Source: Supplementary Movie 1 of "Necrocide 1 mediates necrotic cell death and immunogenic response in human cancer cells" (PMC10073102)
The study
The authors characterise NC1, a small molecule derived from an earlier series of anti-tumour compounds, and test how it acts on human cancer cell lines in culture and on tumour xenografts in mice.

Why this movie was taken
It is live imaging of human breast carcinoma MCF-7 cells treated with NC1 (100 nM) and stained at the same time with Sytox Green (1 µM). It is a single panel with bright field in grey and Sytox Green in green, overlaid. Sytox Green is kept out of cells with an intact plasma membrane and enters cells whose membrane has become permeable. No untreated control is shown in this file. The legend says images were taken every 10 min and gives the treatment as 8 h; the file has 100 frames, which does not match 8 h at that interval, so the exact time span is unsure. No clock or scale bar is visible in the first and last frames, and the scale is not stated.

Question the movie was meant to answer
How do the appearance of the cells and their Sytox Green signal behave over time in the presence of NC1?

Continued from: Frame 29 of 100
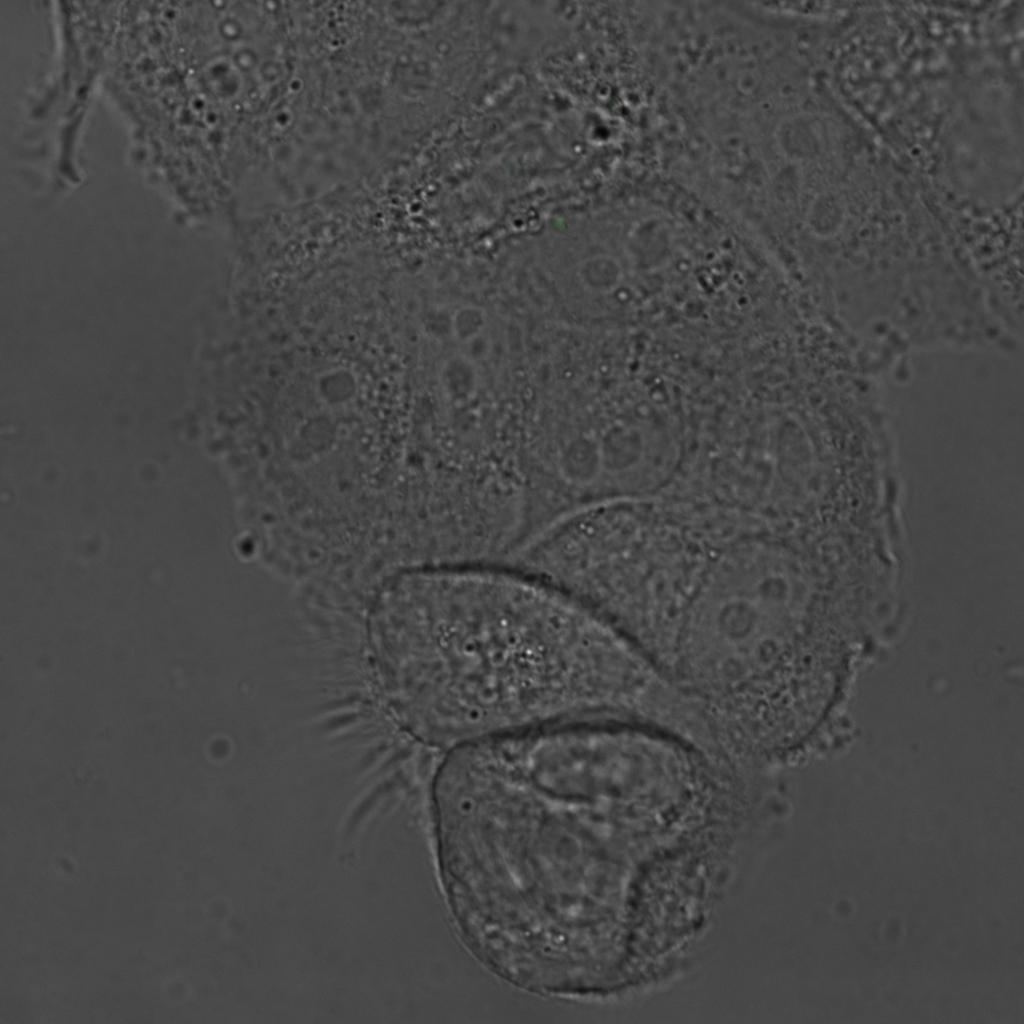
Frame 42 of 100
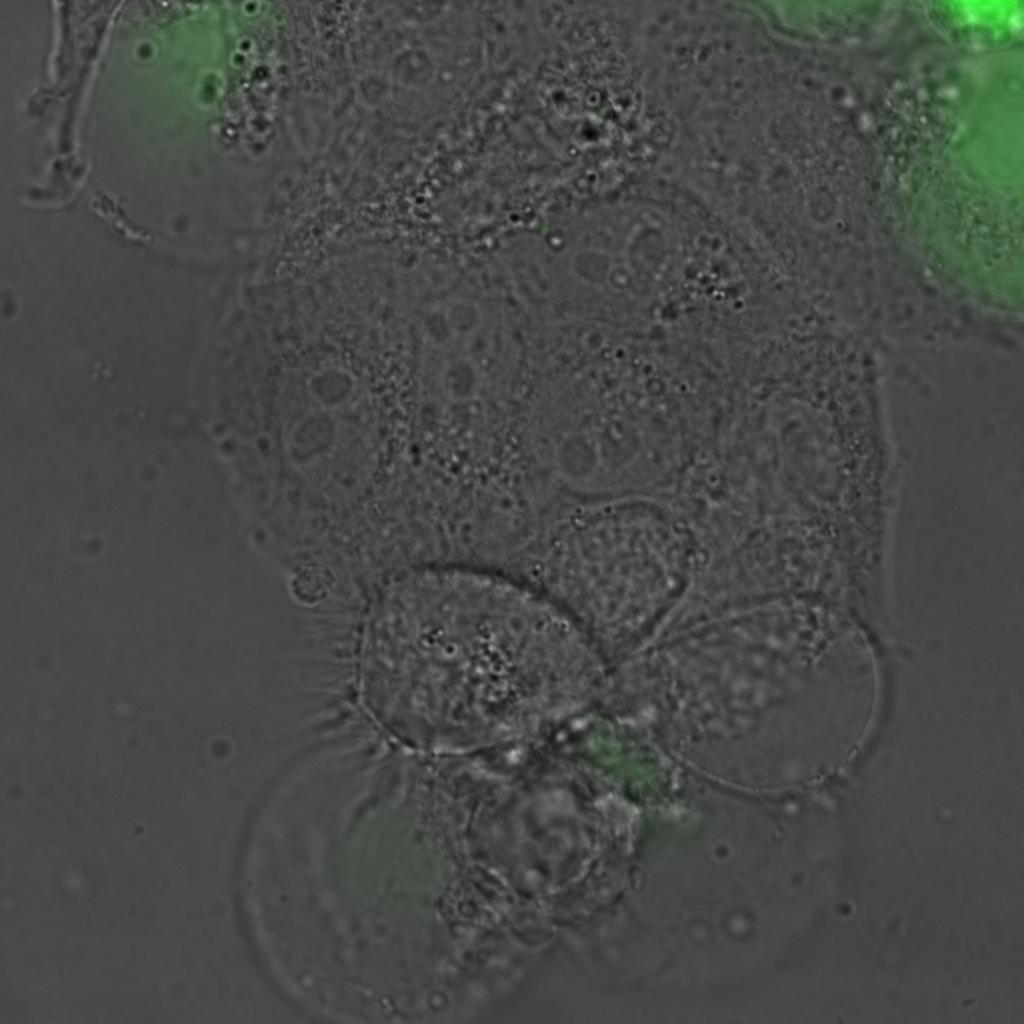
Several cells now lose volume control and then their membrane barrier, a lytic, oncosis-like change. The upper bulge is still dye-free at frame 30, turns faintly Sytox-positive by about frame 32 and then brightens throughout, while a neighbour partly outside the field fills from frame 30 and becomes brightest. The cell at the island's upper free edge inflates a clear bulge by frame 35 and takes up dye from 37. The rounded mass at the tip proves to be several cells: large, nearly organelle-free balloons push out on both sides from frame 37, Sytox marks an oval, probably nuclear, body at frame 40, and one balloon stains weakly by 42. Water and ions probably entered first, lifting membrane off the actin cortex, with openings large enough for dye coming later.

The lower cell that had raised a dark rim now balloons too, still without dye, so its rim may have marked early failure. Its fibre-bearing neighbour stays domed and sealed, and the central flat cells, including the granule-rich one, keep their form. Death is therefore asynchronous. Swelling argues against classic apoptotic shrinkage, but does not identify the pathway, or, without a control, prove NC1 caused it.

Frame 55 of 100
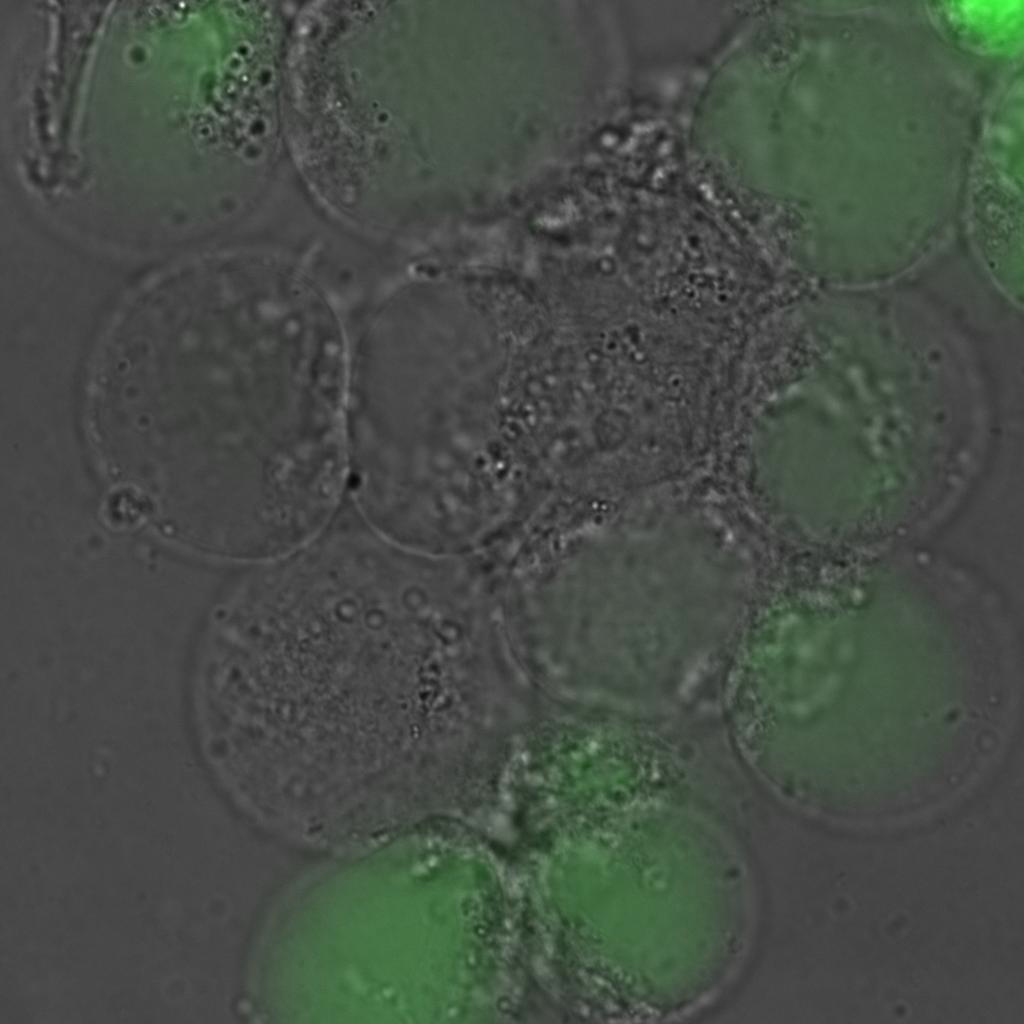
Lytic swelling now spreads from the margins into the flat centre of the island. Marginal cells balloon first and gain Sytox a few frames later, repeating the earlier order: probably, pumps fail to balance ion leaks, water follows, and larger membrane openings come afterwards. The lag varies, since one ballooned marginal cell remains almost dye-free while those on the opposite side brighten.

The fibre-bearing cell first contracts into a tighter, rounder body, then inflates abruptly at about frames 52 to 53 while still excluding dye, so rounding and swelling were separate phases in it. Its small neighbour swells earlier and becomes faintly Sytox-positive. At the tip, one faint balloon disappears between frames 42 and 43, leaving a compact, granular, Sytox-positive remnant, so that cell probably burst or collapsed. The body beside it inflates at once and later fills with dye.

The granule-rich cell is pressed into a coarse ridge between its ballooning neighbours by frame 50, without clear swelling or staining. The innermost cells still exclude Sytox, but one has started to swell. Marginal cells may fail sooner because they are less supported, or death signals may pass between neighbours; timing alone cannot separate these.

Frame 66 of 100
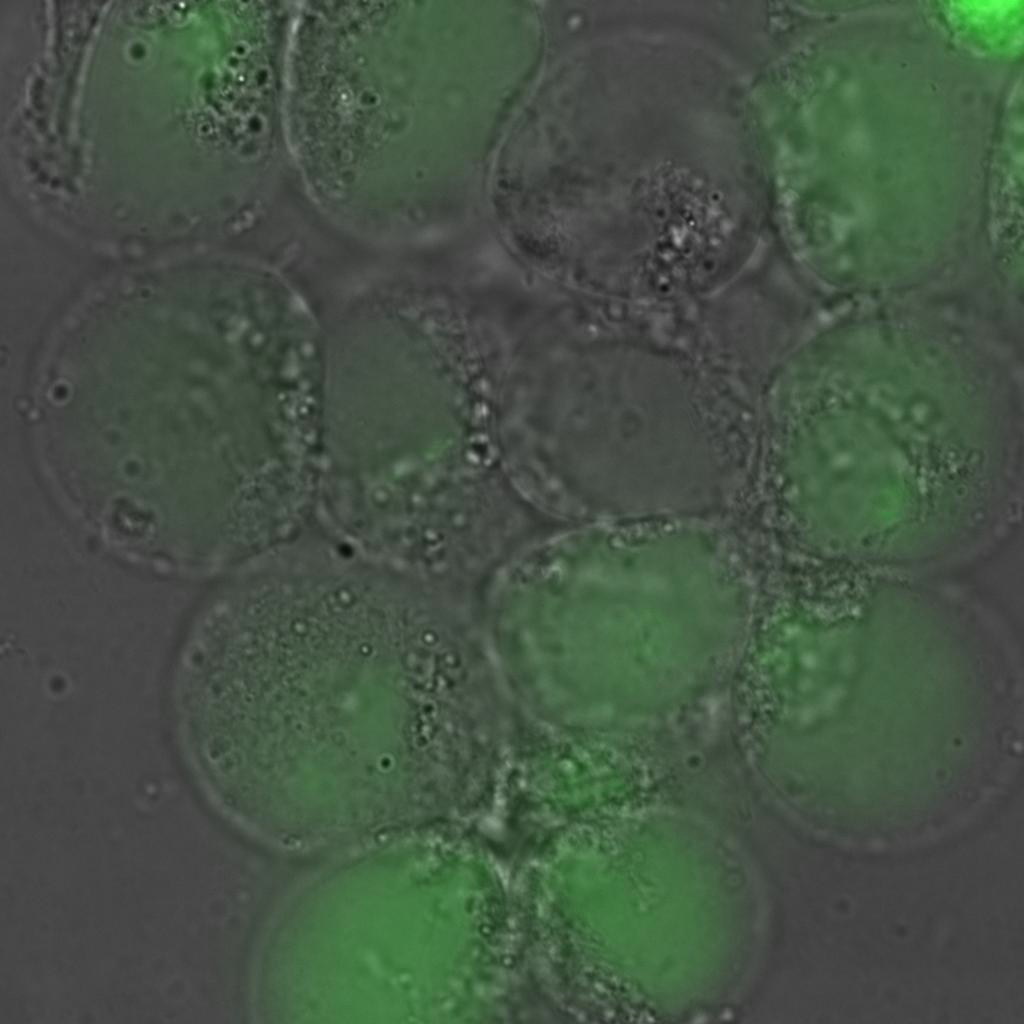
The last flat cells in the visible island now fail. The two innermost cells first tighten, their shared border becoming distinct. The central one then rounds into a smooth, clear dome, while the upper one darkens into a compact body and balloons at frame 64, its granules gathered at one side. The upper still excludes Sytox, and the central dome is only at the edge of detection, so contraction and then swelling before dye entry, as in the fibre-bearing cell, recurs here. The granule-rich cell can no longer be told apart from the debris above them, so its fate is unclear.

Cells that swelled earlier now leak. The inner cell that had begun to swell turns positive from about frame 59, with a narrow bright streak across it. Sytox rises gradually in the fibre-bearing cell, in patches that may include its nucleus; its small neighbour brightens, and the nearly dye-free marginal cell turns weakly positive. Their domes persist as dye enters, which suggests limited openings rather than outright bursting: probably ions and small dye pass while trapped macromolecules keep drawing in water. No cell shows apoptotic shrinkage and fragmentation, but the molecular pathway remains unidentified.

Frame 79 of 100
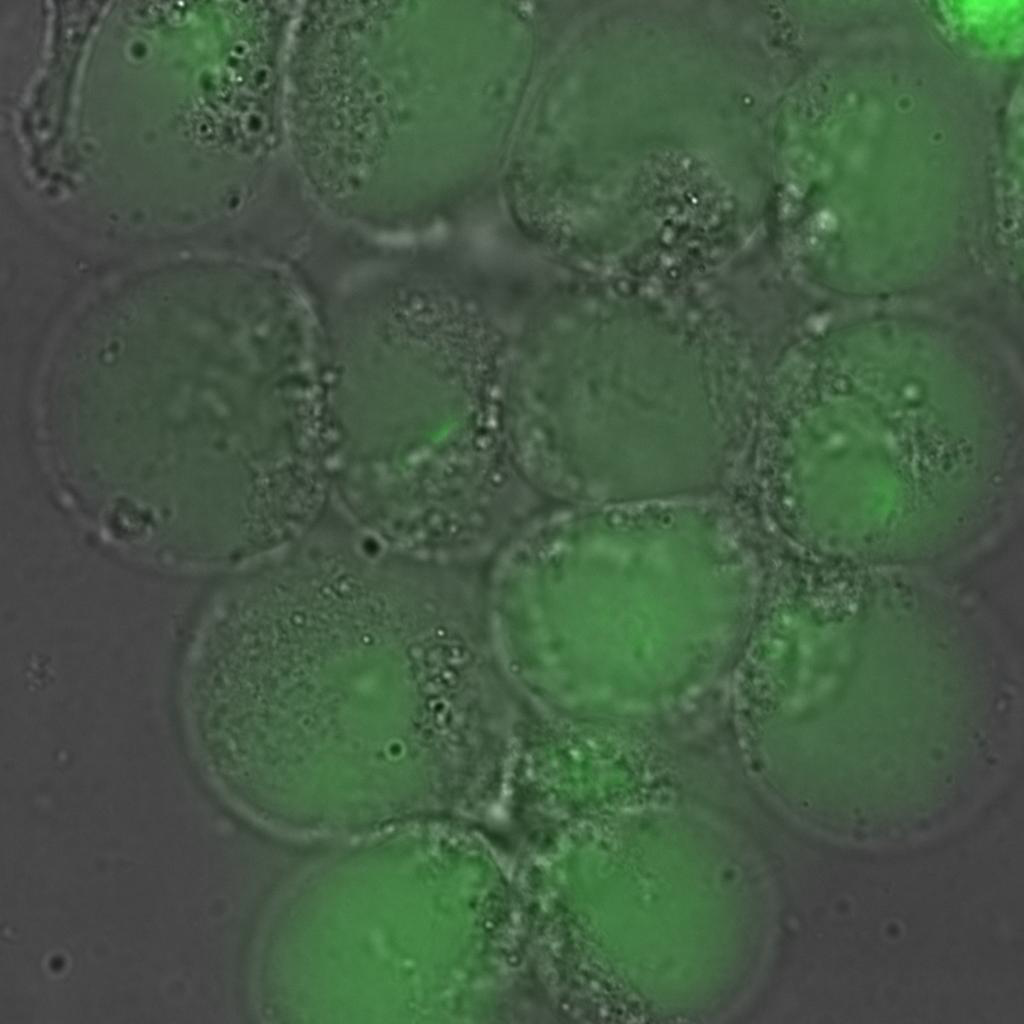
The last two sealed cells now lose their membrane barrier, so every swollen cell clearly in view has gone on to leak. In the upper of the two innermost cells, Sytox is absent at first, turns faint within a few frames, then climbs steadily; its central neighbour follows a similar slow course while its clear dome spreads a little. The gradual rise, without collapse, again fits limited permeability. Signal fills the domes diffusely rather than marking only a nucleus, perhaps from RNA or released DNA, with out-of-focus light from the thick bodies.

Elsewhere, swelling has largely stopped. The older domes hold their size, probably because internal osmotic pull is now balanced by membrane and cortical resistance, or because solutes leak out. The fibre-bearing cell develops a more distinct dye-bright central patch, probably its nucleus, and a neighbouring inner cell brightens too, but one marginal cell stays weakly stained. Staining therefore differs widely among cells that look equally swollen, whether because their openings differ or because less nucleic acid is accessible or in focus.

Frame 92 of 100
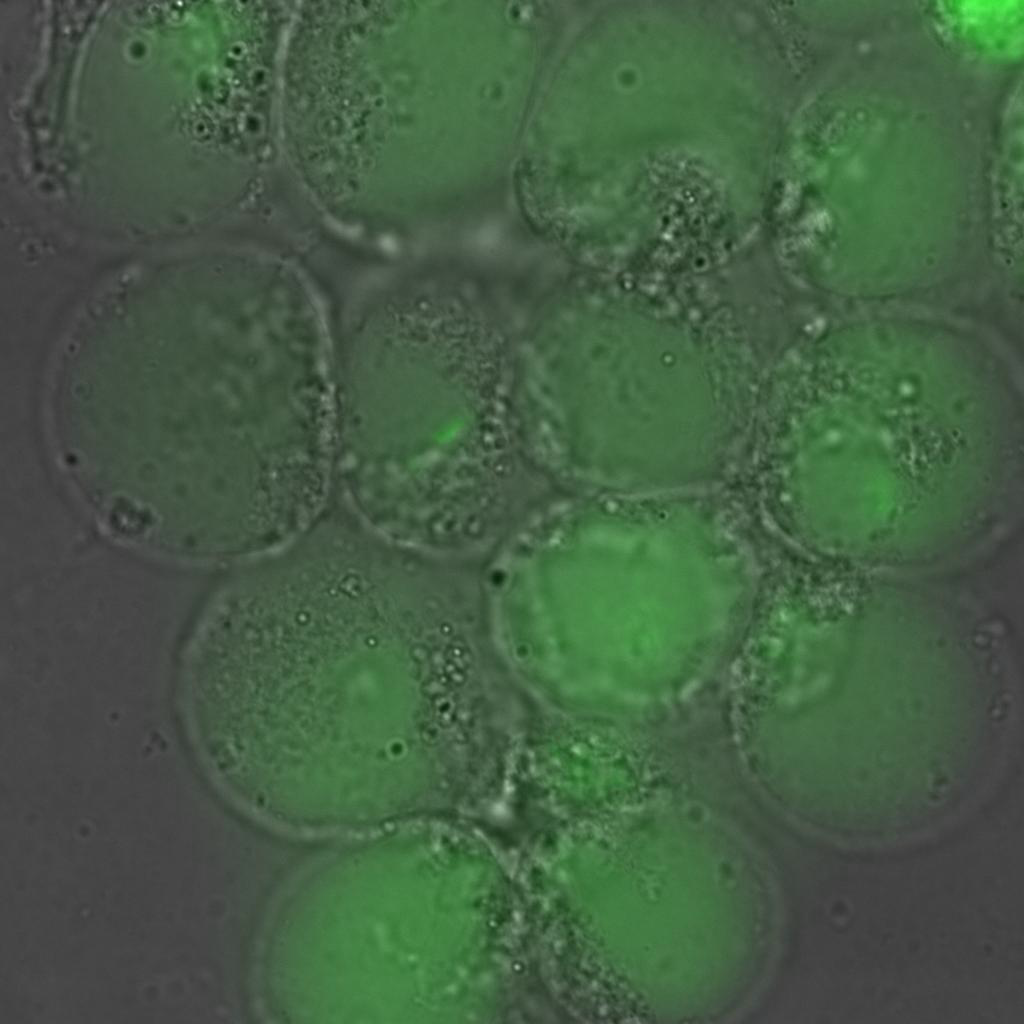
The island is now in a late, largely passive phase: dye is still seeping into the last cells to leak, while the swollen bodies hardly change. The two innermost cells brighten steadily with Sytox across their domes, by about two fifths over this interval and without a sudden jump or collapse. This fits slow entry through limited openings and binding to nucleic acids, though thick bodies blur where the dye sits. Cells that leaked earlier gain less: several still rise by roughly a sixth, while the tip and fibre-bearing cells are nearly level, probably because dye entry or binding approaches balance.

Staining still differs widely: the weak marginal cell stays weak despite its large dome. In the inner cell beside it, a narrow Sytox-bright streak stays fixed and its dome stays dim; the streak may be a compressed nucleus seen edge-on or other dye-binding material.

Granules mostly keep their clustered positions, unlike the early vesicle traffic, which suggests that motor-driven transport has failed. No dome deflates or fragments, and no cell respreads, so the swelling shows no sign of recovery.

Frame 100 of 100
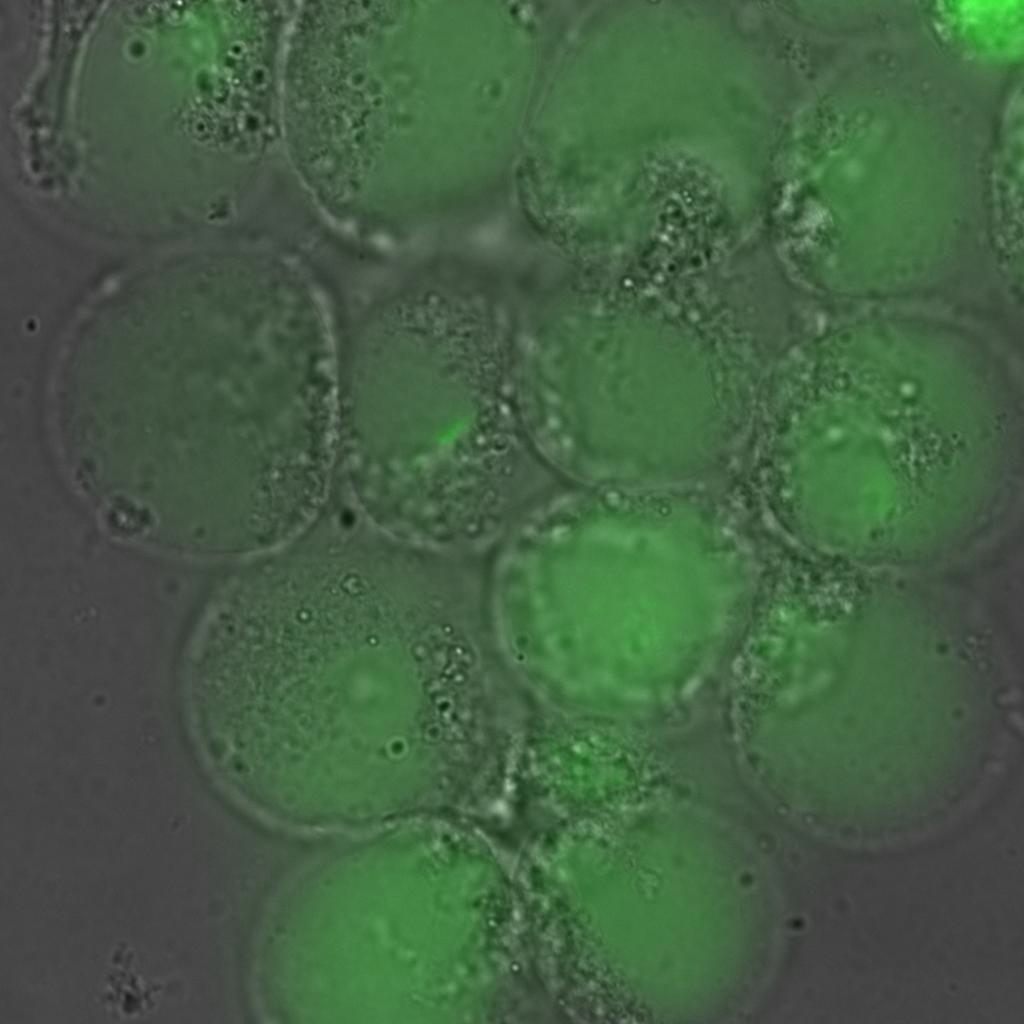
The island ends as swollen, permeable cell bodies approaching a passive steady state. Sytox still creeps up by a few percent in several cells, including the upper of the two innermost, its marginal neighbour and the small inner cell, while the central innermost dome and the tip and fibre-bearing cells are nearly level. The rises are slowing, as expected if dye entry and binding approach balance. Granule clusters, the weak marginal cell and the narrow bright streak hardly change, and no dome shrinks, fragments or respreads.

The staining differences persist near this plateau, so they need not reflect how fast dye enters. They could equally reflect how much nucleic acid remains accessible, or whether the nucleus lies in focus.

Across the movie, contraction or rounding came first in several cells, ballooning followed, and Sytox usually entered later and gradually. That order fits osmotic, oncosis-like death with progressive membrane permeabilisation, probably after ion balance failed. The movie does not identify the molecular pathway, and without an untreated control it cannot by itself assign the death to NC1.

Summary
An MCF-7 island stays alive while its pumps offset ion leaks and its plasma membranes exclude Sytox Green. Through about frame 22, cells ruffle and move vesicles, signs of working actin and ATP supply; some contract and dome, without detectable dye entry. The upper domed cell fails first, with a brief faint Sytox patch (frames 23–27) and then a clear bulge. Between frames 30 and 42, it and several other cells, mainly at the margins, balloon into clear domes and begin to admit Sytox. Swelling then moves unevenly inward, reaching the last two flat inner cells by frame 64. These brighten by frame 79 and slow toward a plateau by frame 100. One tip balloon disappears between frames 42 and 43, probably by bursting; the other domes clearly in view persist and none recovers. Late granules are almost motionless.

The likely sequence is ion-balance failure, water entry and detachment of membrane from cortex, then larger openings that pass dye: an oncosis-like, lytic death. In other work, NC1 (Necrocide 1) holds the human cation channel TRPM4 open, and the sodium influx causes balloon-like necrosis (PMC13448252), which fits this order. Clock times are uncertain: frame 42 is near 3.3 h if the file spans 8 h, but near 6.8 h at 10 min per frame.

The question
In the presence of NC1, flat, joined, Sytox-excluding cells become swollen, Sytox-positive domes. Frames 1 and 17 show the sealed state; by frame 29 the first bulge has formed. Frame 66 shows the order best: the two innermost cells are swollen but nearly dye-free, while most neighbours are stained. By frame 100 those two are positive. Sytox entry usually trails swelling by a few frames and is gradual, asynchronous and unequal; one marginal cell stays weak.

The movie clearly answers how appearance and dye behave in this island. It only partly addresses NC1's action: with one field and no untreated control, it cannot show that NC1 causes the death, nor test sodium entry or name the pathway. The granule-rich cell is pressed into a ridge and its fate cannot be followed.

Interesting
First, the upper cell that domed by frame 14 shows a faint central Sytox patch at frames 23–27, loses it, then balloons and stains lastingly from about frame 32. A small leak may open and be repaired before volume control fails, or the stained nucleus may only have left focus. Confidence is low, because the patch is faint and the cell partly outside the field. Three-dimensional imaging with nuclear and membrane markers, and blocking ESCRT-III repair, would test this.

Second, inner cells fail last (frames 42–66). Death signals may spread, or crowded neighbours may resist swelling. The pattern is fairly clear here, but its cause is not. Many islands, gap-junction blockers and mixtures of cells with and without TRPM4 would test this.

Third, most domes persist after dye enters, yet one tip balloon vanishes within a frame, and staining stays unequal (frames 42–100). Openings may usually be small, with trapped macromolecules sustaining swelling, and only occasionally end in rupture. Confidence is moderate for limited permeability and low for what causes the differences. In other forms of necrosis, swelling activates NINJ1, which then permeabilises the membrane (PMC10657445). Sized dextrans, sodium imaging, osmotic protectants and NINJ1 loss would separate pore size, ion entry and rupture.

